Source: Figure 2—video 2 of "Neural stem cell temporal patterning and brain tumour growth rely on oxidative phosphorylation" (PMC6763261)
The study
The authors use RNAi to knock down parts of the mitochondrial respiratory chain or of glycolysis in Drosophila neural stem cells (NSCs) and brain tumours, and test what each contributes to stem cell and tumour behaviour.

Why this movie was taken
It is live imaging of NSCs in the thoracic ventral nerve cord of brains dissected from late third-instar (wandering) larvae, 72 h after larval hatching at 29°C, kept in culture medium at room temperature. Left panel: control, one copy of UAS-mCD8-GFP. Right panel: one copy of UAS-mCD8-GFP plus RNAi against a complex I subunit (ND75/NDUFS1). Both are driven by the NSC driver Worniu-GAL4. The signal, shown in white, is mCD8-GFP, which outlines cell membranes. Z-stacks of the ventral side were taken every 3 min 50 s for 3 h; whether a single section or a projection is shown is not stated. The clock reads h:min:s. Red arrows are the authors' marks on selected NSCs. Scale bars 20 µm. A companion movie shows early third-instar larvae.

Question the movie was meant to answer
Does complex I knockdown affect NSC division over three hours, compared with control?

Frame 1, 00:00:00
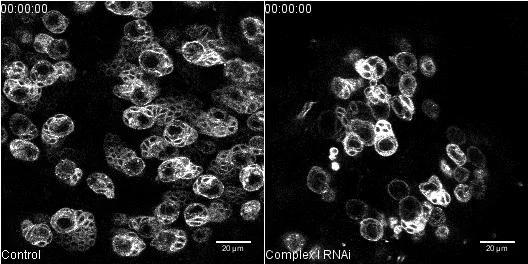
Neural stem cells in the larval ventral nerve cord build the adult CNS by repeated asymmetric division. Each large NSC renews itself and buds off a small ganglion mother cell (GMC), which normally divides once more into two neurons or glia. Worniu-GAL4 is active mainly in the NSC, so the mCD8-GFP on small cells is probably largely inherited, making each labelled cluster a rough record of recent divisions. Complex I feeds electrons from NADH into the respiratory chain and pumps protons for ATP synthesis. Its knockdown tests whether NSCs need this to keep cycling, or can manage on glycolysis and the remaining chain.

In control, NSCs roughly 12–15 µm across, many with a dark, probably nuclear, interior, sit against packed small progeny, as expected of lineages that have been dividing steadily. In the knockdown, labelled NSCs are fewer in this field, and many stand alone or with only a few small cells, yet most remain round with intact outlines. This fits reduced progeny output before filming began, although focal depth, field position or weaker label inheritance could contribute. A few small, very bright bodies may be debris or dying cells. One time point cannot give division rate, and no NSC is clearly in cytokinesis.

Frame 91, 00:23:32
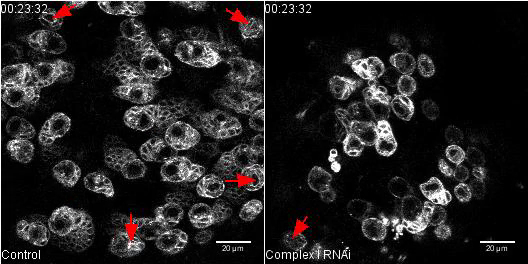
Control NSCs are cycling asynchronously, and several pass through mitosis within these 23 minutes. The clearest is the lower-left NSC beside a honeycomb of progeny. A sharp membrane ring bounds its clear nuclear space at 8–12 minutes, a small cell, probably the new GMC, is capped off at its edge at about 16, and a clear nucleus is back by about 24. A central NSC is speckled from 4 to 12 minutes and dark again by about 20. Neuroblast mitosis is known to be semi-closed, with CD8-GFP-labelled nuclear membrane persisting around the spindle (PMC8491657). The ring is therefore probably this remodelled envelope, and its loss to speckle probably marks mitotic exit, with daughter nuclei still small. The authors mark these cells during just these phases, so their arrows probably denote mitoses. They mark six control NSCs by now, in separate lineages and at staggered times.

In the knockdown, only one NSC, a dim cell at the edge of the group, has been marked, and only now. The other NSCs largely keep their outlines and interiors, so they look intact but slow or paused in the cycle. Fewer NSCs are in this field, so the interval is too short for a rate.

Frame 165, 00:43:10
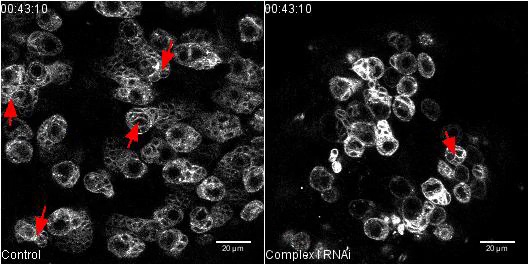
Control NSCs keep entering mitosis, and asymmetric cytokinesis can now be followed. In an upper central NSC, a membrane ring bounds the clear nuclear space at about 31–35 minutes. By 39 minutes, curved membrane sheets cross the cell, probably the membrane envelope around the spindle, and by 43 minutes a small cell, probably the new GMC, sits at its edge. An NSC toward the left similarly shows a small bud at 39 minutes and a clearer interior by 43. Six more control NSCs have been marked, including a central one whose nuclear space has just become crossed by curved membranes.

In the knockdown, only one further NSC is marked. It rounds up and fills with membrane signal at about 27–31 minutes, and by 39–43 minutes internal membranes wall off unequal compartments inside a still-round outline. No pinching of the cell or separate GMC is seen yet, so it appears to be in mitosis rather than already divided. Reduced complex I evidently does not prevent this NSC from starting division. The deficit so far lies in how often NSCs enter mitosis, though two events cannot settle this, and 12 minutes or more with internal compartments is at the long end for the control cells seen here. The unmarked NSCs stay intact, with little change.

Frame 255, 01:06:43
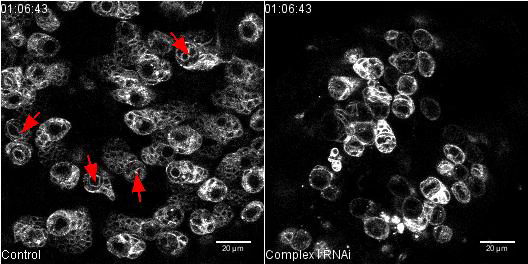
Control NSCs keep entering mitosis steadily, with eight newly marked since 43 minutes. The central NSC completes the sequence: its curved internal membranes collapse toward one side by 51 minutes, and a clear nuclear space is back by 55–59. An upper-left NSC follows: membrane sheets tighten around its clear space at 47–51 minutes, speckle replaces them by 55, and a nuclear space is returning by 63–67. Mitosis also has a visible lead-in. In two NSCs below the centre, membrane tightens into a sharp ring around the nuclear region, and in one of them the ring gives way to speckle by 67 minutes, after only about 4–8 minutes.

In the knockdown, no new NSC is marked. The NSC marked at about 40 minutes keeps its internal compartments until 47, fills with speckle at 51–55, and regains a clear nuclear space by about 63. It therefore exits mitosis, but more than half an hour after it first filled with membrane, against roughly 12–20 minutes in control NSCs so far. In a bright NSC at the base of a stack of small cells, membranes cross the formerly dark interior from about 59 minutes, probably a new mitotic entry. An unmarked upper NSC also forms a ring and then a membrane loop at one side (47–67 minutes), without a resolved daughter. Entry is infrequent, and mitosis itself may be slow.

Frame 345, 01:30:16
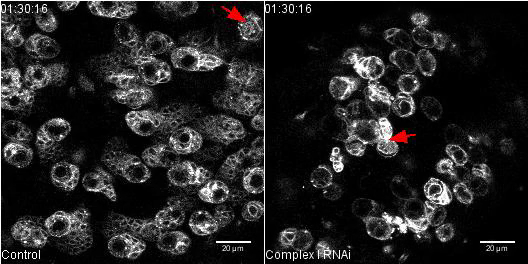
Control NSCs continue to divide asynchronously, with three newly marked. One, at the upper right edge, is dividing again: first marked at 0:16 and now at 1:26, it gives a cycle of only about 71 minutes. An upper NSC attached to a tapering group of progeny shows a near-complete mitosis: its small, sharply ringed nuclear region at 67 minutes is speckled throughout by 74, and a clear nucleus is back by about 82. The similarly ringed NSC below the centre goes unmarked, yet loses its ring by 74 minutes and regains a clear nucleus. An unmarked NSC at the left edge splits off a bright small cell at about 71. The marks therefore undercount control mitoses.

In the knockdown, a third NSC is marked, the bright one at the base of the stack. Membranes have crossed or ringed its interior since 0:59 and give way to speckle only at 1:26, about 24–28 minutes later, against some 4–12 minutes in most control NSCs so far. By 90 minutes it is rounder, abutting a compact bright stack where a GMC has probably just been added. Two more knockdown NSCs also hold rings, an upper one since about 1:14 and a lower one since 1:22. Complex I-depleted NSCs can divide, but few do, and those that enter mitosis seem to dwell long in the ringed stage.

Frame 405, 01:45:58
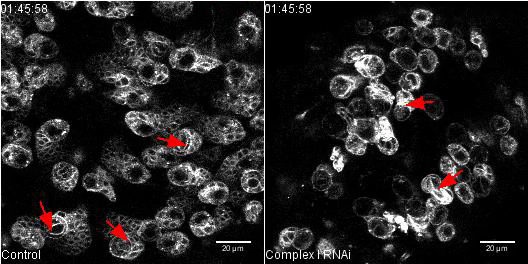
Complex I-depleted NSCs complete the ring-to-division sequence clearly, but slowly. In the upper part of the group, the NSC ringed since about 1:14 keeps its ring until 1:34, loses it by 1:38, and by 1:42 has split off a bright smaller cell: nearly half an hour from ring to partition. The lower NSC, ringed since 1:22, passes through an angular ring and a curved sheet and is partitioning at 1:46, after about 24 minutes. The NSC marked earlier has regained a clear nucleus by 1:38. Above the first pair, another NSC forms a tight ring at about 1:38 that has opened into a curl by 1:46.

Control NSCs gain three marks, and all three are second divisions: the central, lower-left and lower NSCs were first marked at 0:04, 0:12 and 0:16, giving cycles of about 90–102 minutes. The central one is ringed from about 1:30–1:34 and crossed by arcs by 1:46. Other control NSCs divide unmarked, including one near the top that is ringed at 1:38 and split at 1:46, and one near the right edge, ringed at 1:30 and split by 1:42.

Marks nearly match here (two against three), but true control divisions are more numerous. The ringed stage lasts clearly longer in the knockdown, so mitosis, or its prophase, appears delayed as well as rare. Cells newly visible at the knockdown group's edge probably drifted into focus.

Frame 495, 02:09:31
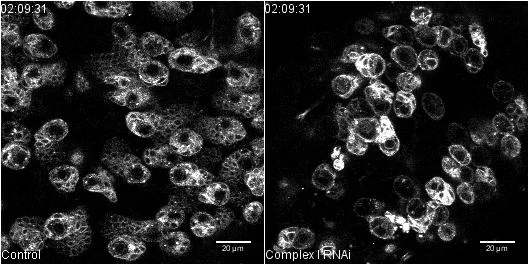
Three control NSCs and two knockdown NSCs finish the mitoses under way at 1:46, and nothing new is marked afterwards. In the lower-left control NSC, concentric membrane sheets close in on the clear space at about 1:54. A compact nuclear region is back by 2:02 and then widens, consistent with nuclear re-formation and swelling after mitosis. The other two marked controls also regain clear interiors. Control division has not stopped, however: an NSC at the right edge, marked at 0:24, is ringed again at 1:46–1:54 and carries a bright new cell at 2:02, an unmarked second division about 94 minutes after its first.

In the knockdown, the two partitioned NSCs recover a nuclear region by about 2:02 beside smaller bright cells, probably GMCs, so complex I-depleted cells do exit mitosis, some 40 minutes after their rings first formed.

The curled NSC above the first pair closes into a tight ring again and keeps it until 2:06, about 27 minutes after it first appeared. By 2:09 speckle fills its interior beside a bright mass at its edge, so it is probably leaving mitosis, unmarked. A further upper NSC has been ringed since about 1:58. Long ringed stages thus recur in knockdown NSCs, whereas control rings here last about 8–16 minutes.

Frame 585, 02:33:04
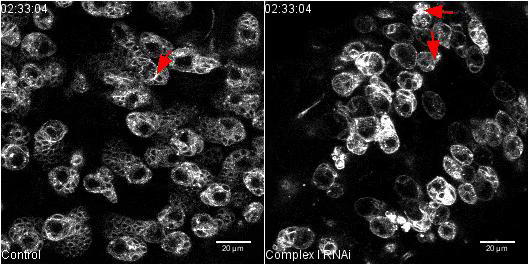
Both genotypes add marked divisions here: one NSC in control, two in the knockdown. The control cell is the upper central NSC that divided at 0:43, now dividing again about 106–110 minutes later. It has a clear nucleus at 2:09, gathers sharp concentric membrane around it by 2:13–2:17, then shows curved sheets at 2:21 and a broad arc at 2:25. A bright straight boundary crosses it at 2:33, probably the new interface with its daughter. An unmarked control NSC toward the right edge also shows concentric membrane at 2:17–2:21 that is lost by 2:25, so marks undercount control mitoses.

In the knockdown, the uppermost NSC is marked at 2:25 and by 2:33 carries a bright cap, probably a GMC. The NSC ringed since about 1:58 keeps its ring or folded sheet until 2:25–2:29, then fills with speckle at 2:33. That is about half an hour, roughly twice the 12–16 minutes of the control NSC dividing alongside it, and supports a slow prophase or an extended spindle stage when complex I is low. The previously curled NSC regains a clear, irregular interior beside a bright mass by 2:25, so it probably divided unmarked, though partition was not clear.

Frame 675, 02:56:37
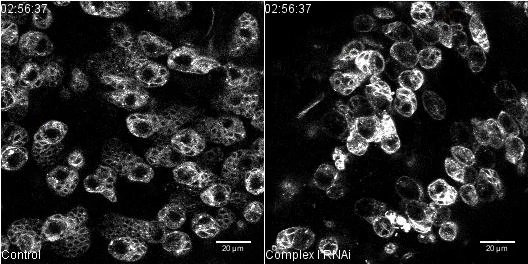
Control and complex I-depleted NSCs each add one marked mitosis, and cells already dividing return to interphase. The left control NSC, above its honeycomb of progeny, first budded at 0:39 and now divides again about 126 minutes later: a ring and curved membranes fill its interior at 2:37–2:41, a cap of membrane crosses it at 2:45, and a compact nuclear space is back by 2:49–2:53. A lower-left control NSC, marked at 0:39, also enters a second mitosis, unmarked, with a sharp ring at 2:45–2:49 and speckle at 2:53. The upper central control NSC re-forms its nucleus by 2:49, supporting its earlier division.

In the knockdown, a left NSC is marked from 2:37 to 2:49 while its interior is filled with speckled membrane, and darker spaces are returning by 2:57, although its GMC is not clearly resolved. The uppermost NSC recovers nuclear spaces, while the other NSC marked earlier is still largely speckled.

By my tally, 28 control marks, in 22 NSCs, compare with eight in eight knockdown NSCs. Many large labelled cells are now visible in the knockdown, so sparse sampling alone is unlikely to explain that gap. Six control NSCs were marked twice, 71–126 minutes apart, and no knockdown NSC was. Complex I loss therefore probably lengthens the cycle. Its long-lasting rings place part of the delay around mitosis, and slower G1/S or G2 progression, which this membrane marker cannot separate, may add to it.

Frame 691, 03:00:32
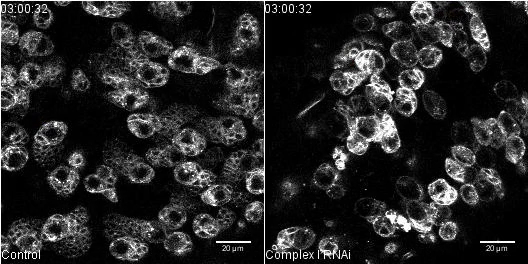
No NSC is marked in this last interval, so the 28-to-8 tally of marks stands, but a control NSC at the left edge, marked at 0:31, is probably in a second mitosis: its clear nuclear space at 2:53 is broken by membrane at 2:57 and crossed by fan-like sheets at 3:01. The lower-left control NSC that was ringed at 2:45–2:49 is regaining a darker interior. The control NSC above the honeycomb of progeny keeps its re-formed nucleus. A compartment at its progeny-facing side is now sharply outlined, but small cells already lay there, so it need not be the new GMC. A central control NSC shows bright membrane between its nucleus and its progeny, much as before, with no sign of mitosis. In the knockdown, NSCs keep their outlines and interiors almost unchanged.

Complex I-depleted NSCs thus remain intact and able to divide asymmetrically, but do so less often and, once ringed for mitosis, more slowly. This fits a longer cycle, possibly from reduced ATP or poorer NADH reoxidation limiting biosynthesis or spindle-stage progress, neither of which is measured here. The tally is also not normalised to NSC number, misses unmarked divisions and compares one field per genotype.

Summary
Larval NSCs divide asymmetrically and repeatedly, each time renewing themselves and adding a GMC. mCD8-GFP shows this cycle through internal membranes. Membrane tightens into a ring around the nuclear space, curved sheets cross the cell, speckle fills it as a small daughter appears, and the nucleus re-forms.

At 0:00, control NSCs adjoin packed progeny, while many complex I-depleted NSCs have few labelled progeny. Control NSCs divide asynchronously throughout, with 20 marked mitoses by 1:07 and eight afterwards. At least eight more after about 1:05 go unmarked. The last six marks are all second divisions of NSCs marked earlier, 71–126 minutes after the first (for example the upper central NSC at 0:43 and 2:33).

In the knockdown, two mitoses are marked by 1:07 and six later. They include NSCs that split off a small cell at 1:42–1:46, and one with a bright cap, probably a GMC, at 2:33. Most of these cells regain nuclei, and most NSCs remain intact to 3:00. More labelled NSCs become visible at the knockdown group's edge, probably through drift.

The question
Largely yes. Complex I-depleted NSCs still divide, but less often: eight marked mitoses in eight NSCs against 28 in 22 control NSCs. Six control NSCs are marked twice, with cycles of about 71–126 minutes, and no knockdown NSC is, so the knockdown cycle is probably longer, though it was never measured directly. The division process is also slower. The ringed stage lasts roughly 4–16 minutes in control but about 20–35 minutes in most knockdown NSCs that could be followed, and some 40 minutes pass before their nuclei return. This does not exclude a longer interphase as well. Not every control NSC was seen to redivide within three hours. Unmarked divisions (many in control, probably a few in the knockdown), one field per genotype and no normalisation to NSC number limit the conclusion.

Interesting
1. Internal membranes form a ring, then curved sheets, in both genotypes (control 0:08–0:12, 2:13–2:25). Other work shows that CD8-GFP marks a nuclear membrane that persists around the spindle in neuroblasts, in a semi-closed mitosis (PMC8491657), so this is probably the same envelope. I am confident of the rearrangement, and fairly confident of its identity. Spindle and lamin markers would confirm it.

2. Five knockdown NSCs hold these membranes for about 20–35 minutes (0:59–1:22, 1:14–1:34, 1:22–1:42, 1:38–2:06, 1:58–2:29), about twice as long as controls or more. A few NSCs in the companion movie of younger larvae suggest the same tendency. Low ATP or altered redox state might slow prophase or hold cells at the spindle checkpoint. Confidence is moderate for the delay and low for its cause. Histone and spindle markers with an ATP or NADH sensor, imaged faster, could test it.

3. Control marks become rarer after 1:07, but this partly reflects unmarked mitoses. Some later control rings also last longer (12–16 minutes at 1:34–1:46 and 2:13–2:25) than early ones, so explanted NSCs may be slowing as nutrients or oxygen run short or light damage builds up. Confidence is low. Enriched or perfused medium, less light and tracking of every NSC would distinguish these.

